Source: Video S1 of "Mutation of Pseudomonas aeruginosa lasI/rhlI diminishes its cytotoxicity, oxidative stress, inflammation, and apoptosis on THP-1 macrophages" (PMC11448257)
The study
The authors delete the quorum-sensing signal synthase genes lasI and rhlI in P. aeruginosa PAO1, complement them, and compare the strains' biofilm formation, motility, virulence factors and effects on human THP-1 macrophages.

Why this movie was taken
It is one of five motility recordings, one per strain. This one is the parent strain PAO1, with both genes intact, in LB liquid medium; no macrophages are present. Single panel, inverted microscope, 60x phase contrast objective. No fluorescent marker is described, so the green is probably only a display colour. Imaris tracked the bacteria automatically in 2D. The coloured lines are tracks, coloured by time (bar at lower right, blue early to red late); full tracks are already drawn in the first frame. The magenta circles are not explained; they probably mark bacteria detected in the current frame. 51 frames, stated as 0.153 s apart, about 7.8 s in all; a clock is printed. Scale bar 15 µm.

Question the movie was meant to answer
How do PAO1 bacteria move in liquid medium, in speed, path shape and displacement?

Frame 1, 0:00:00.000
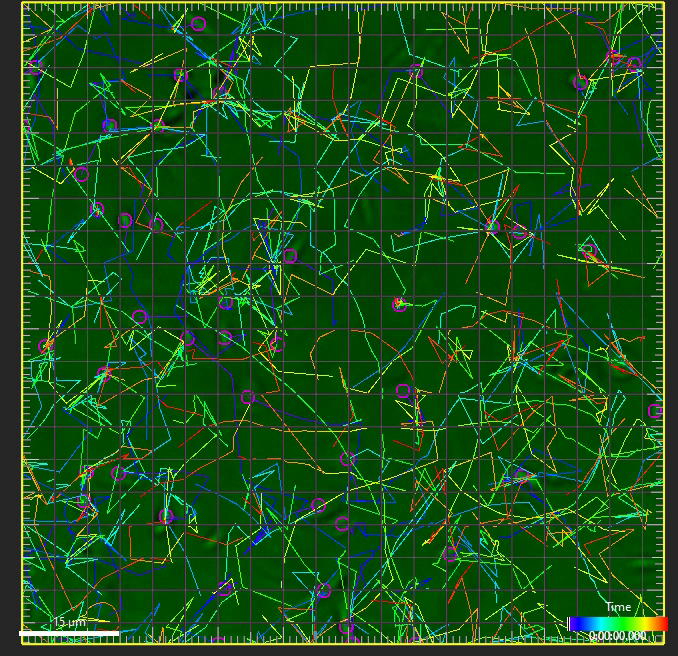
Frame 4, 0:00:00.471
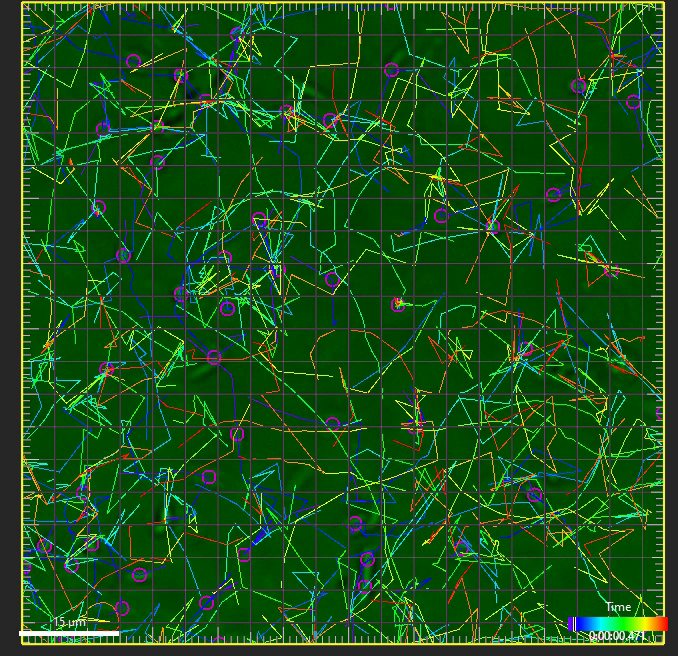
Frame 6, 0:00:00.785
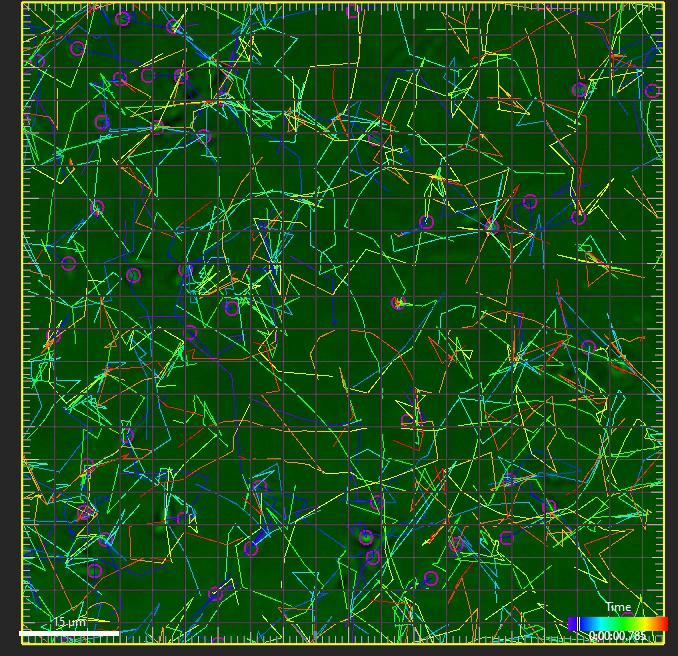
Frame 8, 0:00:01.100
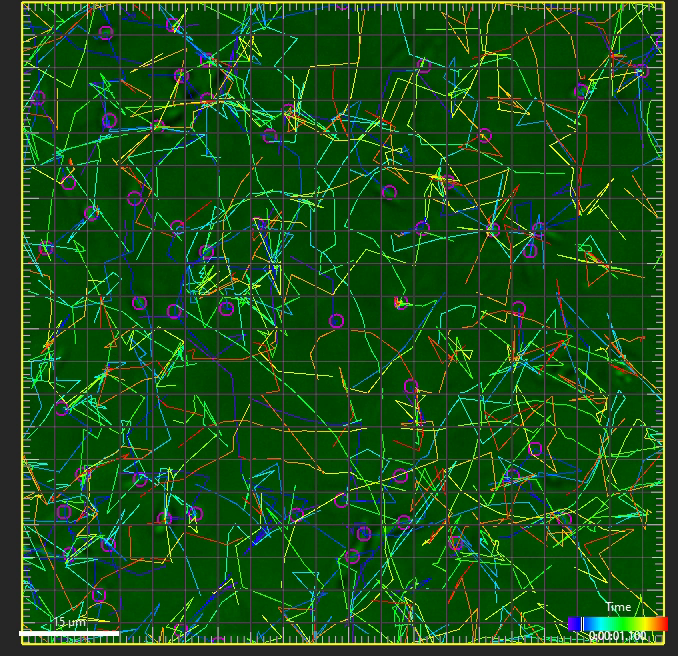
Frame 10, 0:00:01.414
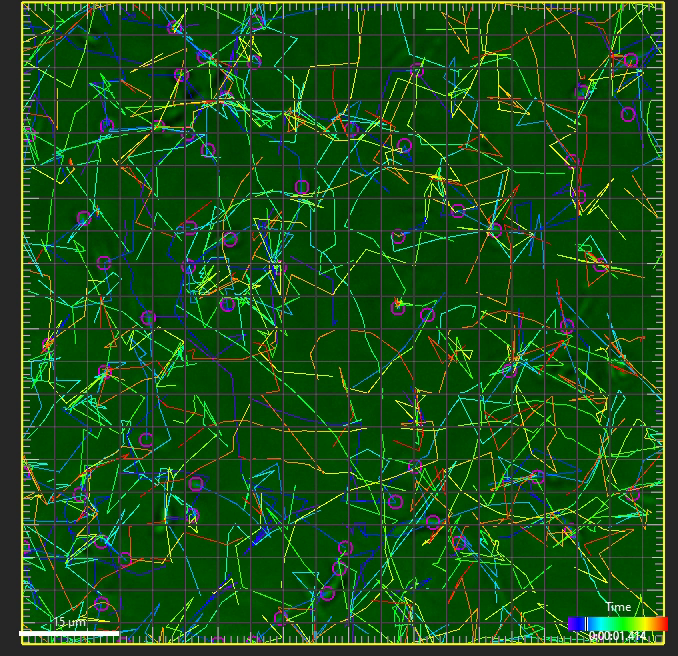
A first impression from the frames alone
Swimming paths share a handedness, and a minority curve the other way. Seen: of 64 longer body-followed runs, 51 bend in the same sense; one cell turns through more than 200 degrees in one sense at about 40 µm/s. Slower cells bend more per micrometre. Established: a rod driven by a rotary flagellum circles near a wall, in a sense set by motor direction and by which wall it is near. Inference: most of these cells swim near one glass surface with the flagellum turning one way. The 13 opposite-curving runs may be cells being pulled rather than pushed, or cells near the other wall. If they are pulled cells, path handedness would give a label-free readout of motor direction in a movie too slow to show reversals directly.

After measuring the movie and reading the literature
Swimming bacteria mostly curve clockwise, probably near glass
In this film 47 of 61 followed runs of Pseudomonas cells bend clockwise on the screen, a real bias of a kind already known for bacteria swimming close to glass; that glass is the cause here is untested, and the film does not show that the few opposite bends are cells being pulled rather than pushed.

What could not be tested comes first. Nothing in the files gives height above glass, there is no far-from-glass recording, and the display may or may not be mirrored. So the wall as cause, and any motor direction, are inferences.

The bias is real. Rod-shaped bodies were followed directly after the drawing was removed. In Video S1, 47 of 61 runs turn clockwise on the screen. The result holds across link settings, inverts exactly under mirroring, and disappears when frames are shuffled. It is seen in all four heading quadrants. If runs that could belong to one cell are merged it is 27 of 38, weaker but still significant. Upper-centre curls at frames 6-15 are visible by eye, and one turns more than 200 degrees at about 42 um/s.

It repeats significantly in 2 of 4 other movies, the complemented strains. It is not shown in the two mutants, and with strict links the double mutant is 21 of 46.

Wall swimming is the best explanation, about 80%. Against it, sharp bodies in Video S1 are no more biased than soft ones, and the slowest cells only 12 of 18. Intrinsic helical swimming remains open.

The minority reading is not supported. Only 2 runs turn more than 30 degrees counter-clockwise, against 24 clockwise, and 4 of 17 keep that sense through the run. That test is weak, and curvature does differ lastingly between runs in this movie. No reversal was found, by a finder that recovers 33 of 50 planted ones, but it misses short legs and long pauses. Pulled cells may exist among the minority; the movie does not identify them.

Slower cells bend more per micrometre, but turn per step does not change with speed, so part of that trend may be measurement noise.

The source paper reports speed and x displacement only. The effect is already in print: P. aeruginosa near glass shows clockwise/counter-clockwise asymmetry and curvature that falls with speed (PMC5155295). Reading motor direction from circling sense was done in H. pylori (PMC7834020).

One loose end: mutant runs are less one-sided, 51 of 89 against 111 of 140, and crowding alone does not explain it. With one field per strain and less sharp mutant bodies, a different focal plane is likelier. Several fields per strain at known height would settle it. Overall, this is a sound observation of a known effect.

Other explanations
1. Minority are pulled (backward) cells near the same wall. For: predicted by hydrodynamics; Pseudomonas reverses. Against: 2 of 61 runs turn more than 30 deg counter-clockwise; 0 reversals found in Video S1 by a finder that recovers 33 of 50 planted reversals. That finder needs at least 4 points on each side and no long pause, so shorter legs are missed. The other movies gave 7 candidates, several resembling crossing cells, with no consistent sign flip. About 25% as the main source; not excluded for single cells.
2. Minority at the opposite wall. Against: they occur among sharp and soft bodies alike (8/30, 6/31). About 5%.
3. Bias is a tracking artefact. Against: mirror, shuffle and setting tests, loops seen by eye, density padding keeps the bias. Under 2%.
4. Drift or swirl. Against: same sense in all heading quadrants, neighbours crossing in all directions. About 3%.
5. Helical or intrinsically curved swimming away from walls: 71% left-handed loops in 3D in PMC3909247. It fits the lack of a sharpness trend; no control here can exclude it. About 15%.

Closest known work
Nearest, opened: PMC5155295. P. aeruginosa near glass and host cells; paths split into clockwise, counter-clockwise, linear and pause; curvature falls with speed; the fast class shows a 'significant CW-CCW asymmetry'. Same: species, one-sided handedness, slower means more curved. Differs: no quorum-sensing strains; its sense is mainly counter-clockwise, not comparable because display parity here is unknown. Left as new: only the weak strain difference, untested.
PMC7834020 (opened): circling sense near glass as a readout of motor direction in H. pylori, the use proposed in the finding.
PMC8478464 (opened): V. cholerae forward runs curve right-handed at the bottom surface, backward runs curve more.
PMC3909247 (opened): 71% left-handed loops in helical P. aeruginosa swimming.
PMC6759568 (opened): circular P. aeruginosa paths at glass, label-free.
PMC4817248 (opened): measured about 65 um from walls to avoid this effect.
PMC4438609 (abstract only): simulated E. coli circling at walls.
One search for lasI/rhlI with path curvature found nothing.

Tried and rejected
Curvature flip at reversals: 0 cases in Video S1 although the finder recovers 33 of 50 planted ones; 7 elsewhere, several resembling crossings, no consistent flip. Persistence of the minority: none found, weak test. Sharpness as a stand-in for height: not significant within any movie. Looser links: the dlasIdrhlI movie has 3 runs above +100 and 6 below -100 deg, but shuffled frames give 0-4, so not trusted. The drawn Imaris tracks were not used.

